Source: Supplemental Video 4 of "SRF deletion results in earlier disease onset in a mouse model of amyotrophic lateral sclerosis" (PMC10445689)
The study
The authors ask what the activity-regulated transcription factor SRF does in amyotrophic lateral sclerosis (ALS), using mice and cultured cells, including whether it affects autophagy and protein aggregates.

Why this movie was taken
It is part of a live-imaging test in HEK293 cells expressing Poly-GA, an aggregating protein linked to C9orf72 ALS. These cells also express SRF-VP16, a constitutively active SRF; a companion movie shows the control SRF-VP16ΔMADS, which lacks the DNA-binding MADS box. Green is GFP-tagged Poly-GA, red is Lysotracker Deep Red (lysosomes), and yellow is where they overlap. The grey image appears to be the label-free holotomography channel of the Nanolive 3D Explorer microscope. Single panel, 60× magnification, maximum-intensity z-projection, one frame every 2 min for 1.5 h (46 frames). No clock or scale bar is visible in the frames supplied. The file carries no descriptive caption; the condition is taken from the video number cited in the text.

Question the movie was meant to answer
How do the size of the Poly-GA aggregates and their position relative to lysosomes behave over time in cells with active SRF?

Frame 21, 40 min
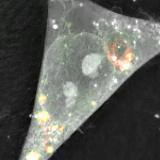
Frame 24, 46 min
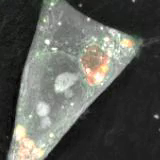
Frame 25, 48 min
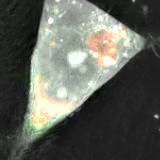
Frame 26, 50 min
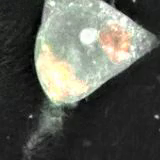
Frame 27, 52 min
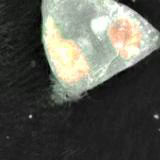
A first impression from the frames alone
Process collapses within one 2-min interval and packs the Poly-GA-bearing acidic bodies into a cap against the nucleus. Seen: the cell advances toward the process until 46 min. By 48 min the process has collapsed to a short taper, by 50 min it is gone, and scattered overlap-positive bodies form one broad cap that only partly disperses later. Established: tensed cells recoil when adhesions fail, and SRF/MRTF targets include actin and adhesion genes. Inference: forced SRF activity could raise tension or alter anchorage, so cell mechanics rather than autophagy could set apparent aggregate size and lysosomal overlap. An area or colocalisation measure from projections would jump here without any aggregation or delivery.

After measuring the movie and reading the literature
Cell arm lets go and piles up lysosomes
In one cell filmed once, a stretched arm loses its grip and pulls back over about six minutes, and the lysosomes and labelled protein clumps at its base then appear as one patch about twice as large, with the measured colour overlap rising or not depending on where the threshold is set.

The tests that would decide the cause (adhesion or myosin markers, z-stacks, many events per condition) cannot be run on a rendered single-cell movie. What follows is one event in one cell.

A stretched HEK293 cell loses hold at one corner, then another, and recoils. The right corner comes free first, entering the field in frame 23, and the cell is drawn toward the lower left. Between 46 and 50 min the lower-left process fails: its width on the bottom edge falls 40, 11, 0 px. The nucleolus then travels 25.5, 25.9, 15.6 and 4.5 px per frame. The collapse is real and is the movie's largest event, but it takes about six minutes, not one interval. Debris neither moves nor brightens, so it is not drift or a grey display change.

Lysotracker-positive bodies at the process base become a cap: about 650-715 px when wholly in view before, 1540 px at frame 26, about 1150 late. The right perinuclear body grows only about 20%, and with the threshold tied to that body's brightness the patch still grows 2.8-fold. Re-entering material, blur and saturation (513 to 1669 pixels) contribute an unknown part.

The reader predicted that area and colocalisation would both jump. Area does. Overlap depends on threshold: at a low green cut it is at ceiling before and after; at a cut of 30 it goes from 0.33 to 0.61 with separate ranges; Pearson does not rise (0.86 to 0.81). This corrects my own first reading of no change. Against a purely mechanical account, overlap at low cut had already climbed from 0.5 to 0.97 by 26 min with the cell still spread, alongside rising displayed green.

The passages read from the paper do not mention the collapse. Figure 8G-H shows this cell only at its start; pooled area and overlap over 40 cells show no jump and already differ at time zero, so this event does not explain the published difference. Methods use a maximum projection and one threshold. The nearest known work shows that greater optical thickness creates false overlap and advises against such projections; what is left is a live example.

Nothing here ties the event to SRF. None of 3 companion movies, including the second SRF-VP16 movie, has such a collapse, and active MRTF-A stabilises adhesions in melanoma cells. Rear retraction is established cell biology. I read this as ordinary retraction (about 0.85) illustrating a known hazard.

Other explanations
1) Re-entry from outside the field. For: pool touches the bottom edge in frames 22-24. Against as sole cause: with the pool wholly in field (frames 9, 12, 18) it was 650-715 px against 1540 after, and no red at the bottom edge in frames 1-15. Bodies further down the process cannot be excluded. Contributing 0.5; sole 0.15.
2) Display gain, saturation or out-of-focus blur. For: green display rises throughout; saturated pixels 513 to 1669 in frames 24-26; the green-threshold dependence of overlap is what brighter or blurred green would give. Against as sole cause: right red body grows about 20%, mean red 61.6 to 69 and mean green 29.0 to 30.1 (frames 24-26), and the gain-normalised area still rises 2.8-fold. Contributing 0.6; sole 0.05.
3) Phototoxic contraction. For: 90 min of exposure, rounding, brighter nucleoli. Against: the cell persists and re-forms a taper with moving fibres. 0.15, no dose control.
4) SRF-driven tension or anchorage change. For: SRF cofactor pathway controls cytoskeletal genes (abstract). Against: active MRTF-A in melanoma cells stabilises adhesions and reduces migration; no collapse in the other SRF-VP16 movie. 0.15.
5) Mitotic entry: nucleoli persist. Below 0.05.
6) Real new aggregation or lysosomal delivery within 4 min. For: overlap fraction does rise at stricter green cuts. Against: Pearson unchanged, change locked to recoil. 0.07.

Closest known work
Nearest: PMC9618187 (passages opened). Simulated thicker optical slices raise colocalisation through false z-overlap; it advises never using maximum projections and avoiding saturation. Same: the measurement hazard. Differs: simulated optical thickness, nanoparticles in macrophages, no live recoil. Left as new: one live example in which a retraction coincides with the jump.
PMC6863396 (passages opened): rear retraction via membrane tension, caveolae and RhoA-ROCK. Same: retraction. Differs: passages read do not follow lysosomes or aggregates.
PMC5342149 (passages opened): active MRTF-A gives expanded cells, stable adhesions, less migration. Same: forced pathway activity alters anchorage. Differs: opposite direction, melanoma cells.
PMC5179500 (abstract only): SRF cofactors balance proliferation and contractility.
PMC6353089 (abstract only): vimentin inhibition moves lysosomes and autophagosomes beside the nucleus; drug, not retraction.
PMC10445689 (source; passages opened).

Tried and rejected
My first conclusion, that fractional overlap does not change at the collapse (low green cuts tied to red), was a ceiling effect and is withdrawn: separate thresholds show a rise at intermediate green cuts but not in Pearson.
Template tracking of the nucleolus failed at the collapse; positions were read by eye instead. Lower-left debris was covered by the cell; only right-hand debris was used. Stage drift, duplicated frames and grey display change were rejected. No matching collapse was found in the companions.

